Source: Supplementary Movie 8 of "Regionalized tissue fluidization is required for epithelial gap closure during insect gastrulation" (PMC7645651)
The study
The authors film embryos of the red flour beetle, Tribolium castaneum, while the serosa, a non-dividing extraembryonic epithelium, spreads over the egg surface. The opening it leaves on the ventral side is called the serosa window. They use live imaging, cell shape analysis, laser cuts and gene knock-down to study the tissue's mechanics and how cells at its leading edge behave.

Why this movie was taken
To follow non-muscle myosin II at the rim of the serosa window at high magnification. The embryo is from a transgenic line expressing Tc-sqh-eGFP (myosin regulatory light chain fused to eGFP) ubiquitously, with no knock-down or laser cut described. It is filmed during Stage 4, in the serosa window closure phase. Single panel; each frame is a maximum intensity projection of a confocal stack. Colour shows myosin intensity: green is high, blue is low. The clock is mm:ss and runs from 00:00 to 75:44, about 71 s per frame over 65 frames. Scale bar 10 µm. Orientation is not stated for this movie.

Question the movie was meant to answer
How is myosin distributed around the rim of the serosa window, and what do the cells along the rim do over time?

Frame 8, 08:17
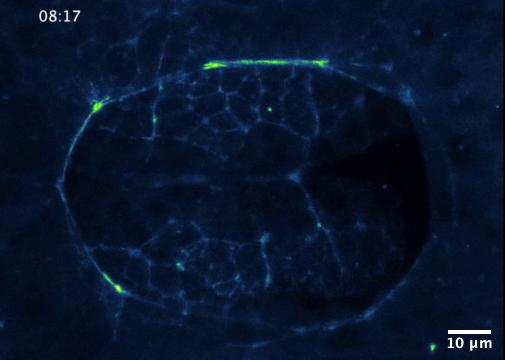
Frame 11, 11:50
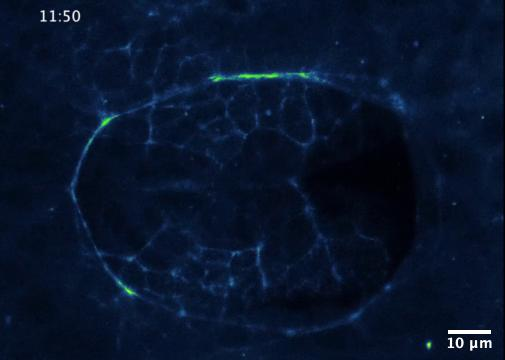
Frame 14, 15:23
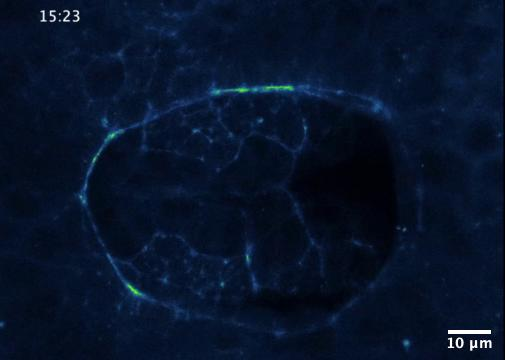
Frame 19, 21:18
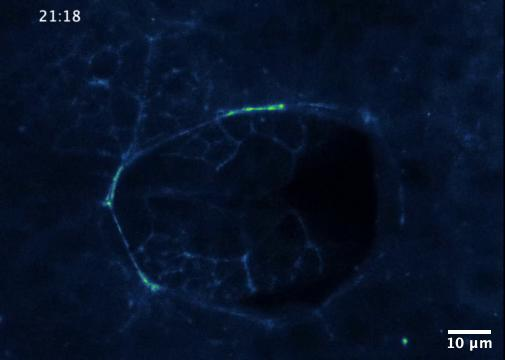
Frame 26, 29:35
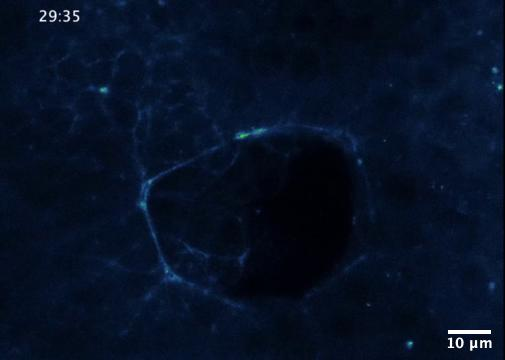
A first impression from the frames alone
A second, rim-parallel myosin line travels a fixed distance behind the apparently myosin-poor edge. The frames show a faint straight myosin line about 9 µm long, lying parallel to the dim rim and roughly 5-6 µm outside it. From about 15 to 25 min the rim and this line move inward together by about 7 µm and keep nearly the same spacing. An underlying embryonic junction should instead be overtaken by the rim. The line may be the real contractile boundary, for example where serosa meets a folding amnion, with the visible edge being the lip of that fold. It could also be an ordinary serosal junction parallel to the edge. If the first idea holds, the dim end does not lack a cable; its myosin sits behind the visible edge, and the apparent mismatch between myosin and advance would need rethinking.

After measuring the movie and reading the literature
Myosin line sits behind window's dim rim
In one movie of the outer membrane closing over a beetle embryo, the side of the opening that looks poor in the motor protein myosin has a thin myosin line about 5 micrometres behind its edge, and the movie cannot settle whether this is the back border of a rim cell or a cable on a folded lip.

What cannot be settled comes first. Without z-slices or identity markers this movie cannot show whether line and edge lie on one folded sheet, and the supplementary figures with orthogonal views could not be viewed. Everything below is one line in one embryo.

At the dim end of the serosa window there is myosin, but behind the visible edge. A thin line parallel to that edge is visible from about frame 6 to 28. It lies 4.5-5.9 µm outside the edge until frame 22, then about 3 µm by frame 28. It advances with the rim at about 0.93 µm/min, faster than the nucleus behind it. So the first reader's observation holds, except that the spacing later shrinks.

The line belongs to, or is linked with, the cable ring: its upper end joins the bright corner node, and the lower cable also leaves the edge and points to its lower end. Where it is measured whole, its bright part shortens from about 11 to 6 µm. Contraction as the cause is inferred.

Two readings remain close. In the first, the line is the rear junction of a broad rim cell with little myosin on its free edge. Supporting it, a nucleus-like spot lies in the band between edge and line: darker than band rows above and below in 18 of 18 frames, and darker than tissue behind the line in 17 of 18. In the second, the line is a cable on an inward-bent lip or at the serosa-amnion boundary. Supporting it, the paper reports such bending, Fig. 4b shows a cable behind the posterior fold edge at Stage 2, and before frame 17 the dimness partly crosses the line.

I had argued that the spot persists to closure as one surface nucleus. Checking weakened this. Seed-free tracking linked early spot and late nucleus in 2 of 4 runs, and 5 of 10 unrelated starts ended on the same late nucleus. The second-row nucleus was recovered from both ends, so the method works on a clear case. I now put the rim-cell reading at 0.45 and the fold or boundary reading at 0.42.

Of 4 other movies opened, one could test the offset: Movie 4 shows the actin cable on the edge.

The paper already holds that low-myosin cells stay at the rim and that the serosa bends inward. The line is visible, unlabelled, in Fig. 4h; Fig. 2 does not show it. What remains new is small: in this embryo, myosin read only along the visible edge would miss the line at this end.

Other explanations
1. Serosa-amnion boundary, or cable on an inward-bent serosal lip, behind the visible fold edge (reader's idea), about 0.42. For: both ends of the cable leave the edge and form an arc behind it; the paper says cable-forming serosal cells often bend inward; Fig. 4b Stage 2 has a cable well behind the posterior fold edge; before frame 17 the nuclear dimness partly crosses the line, as it would if the line lay at another depth. Against: from frame 17 the dimness is on the band side and a nucleus remains at the window to the end, though continuity is unproven. 2. Lamella without a nucleus ahead of the cable, about 0.06: the spot argues against it, 18 of 18 frames. 3. Underlying embryonic or amniotic junction passively overlain, about 0.05: it keeps pace with the rim while embryonic features drift more slowly. 4. Projection or compression artefact, about 0.02: persists over 15 consecutive frames and moves with tissue.

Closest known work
Nearest, opened: PMC7645651 (source). Same: low-myosin cells stay at the rim, high-myosin cells contract and leave; cable at the serosa/amnion boundary; serosa bends inward. Left as new: only that in this embryo the myosin line at the dim end is displaced about 5 µm behind the visible edge for about 20 min, with a nucleus-like spot in between. PMC11274815, PMC6047830 and PMC9574626 (passages opened): amniotic folds and/or a cable at window closure; no offset line in those passages. PMC4309897 and PMC7810754 (search listings only): contractility near a gap edge; protrusions with discontinuous cables; different systems.

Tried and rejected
Fixed spacing throughout: rejected. Nucleus-free lip: rejected after row-controlled profiles. Claim that the spot stops sharply at the line: narrowed, dimness partly crosses it before frame 17. Claim of one nucleus followed to closure: withdrawn as evidence; hand-seeded track not confirmed by seed-free tracking, and the null converges 5 of 10. Polar unwrapping too rough for numbers. Matching offset in Movies 4 and 6: none found.

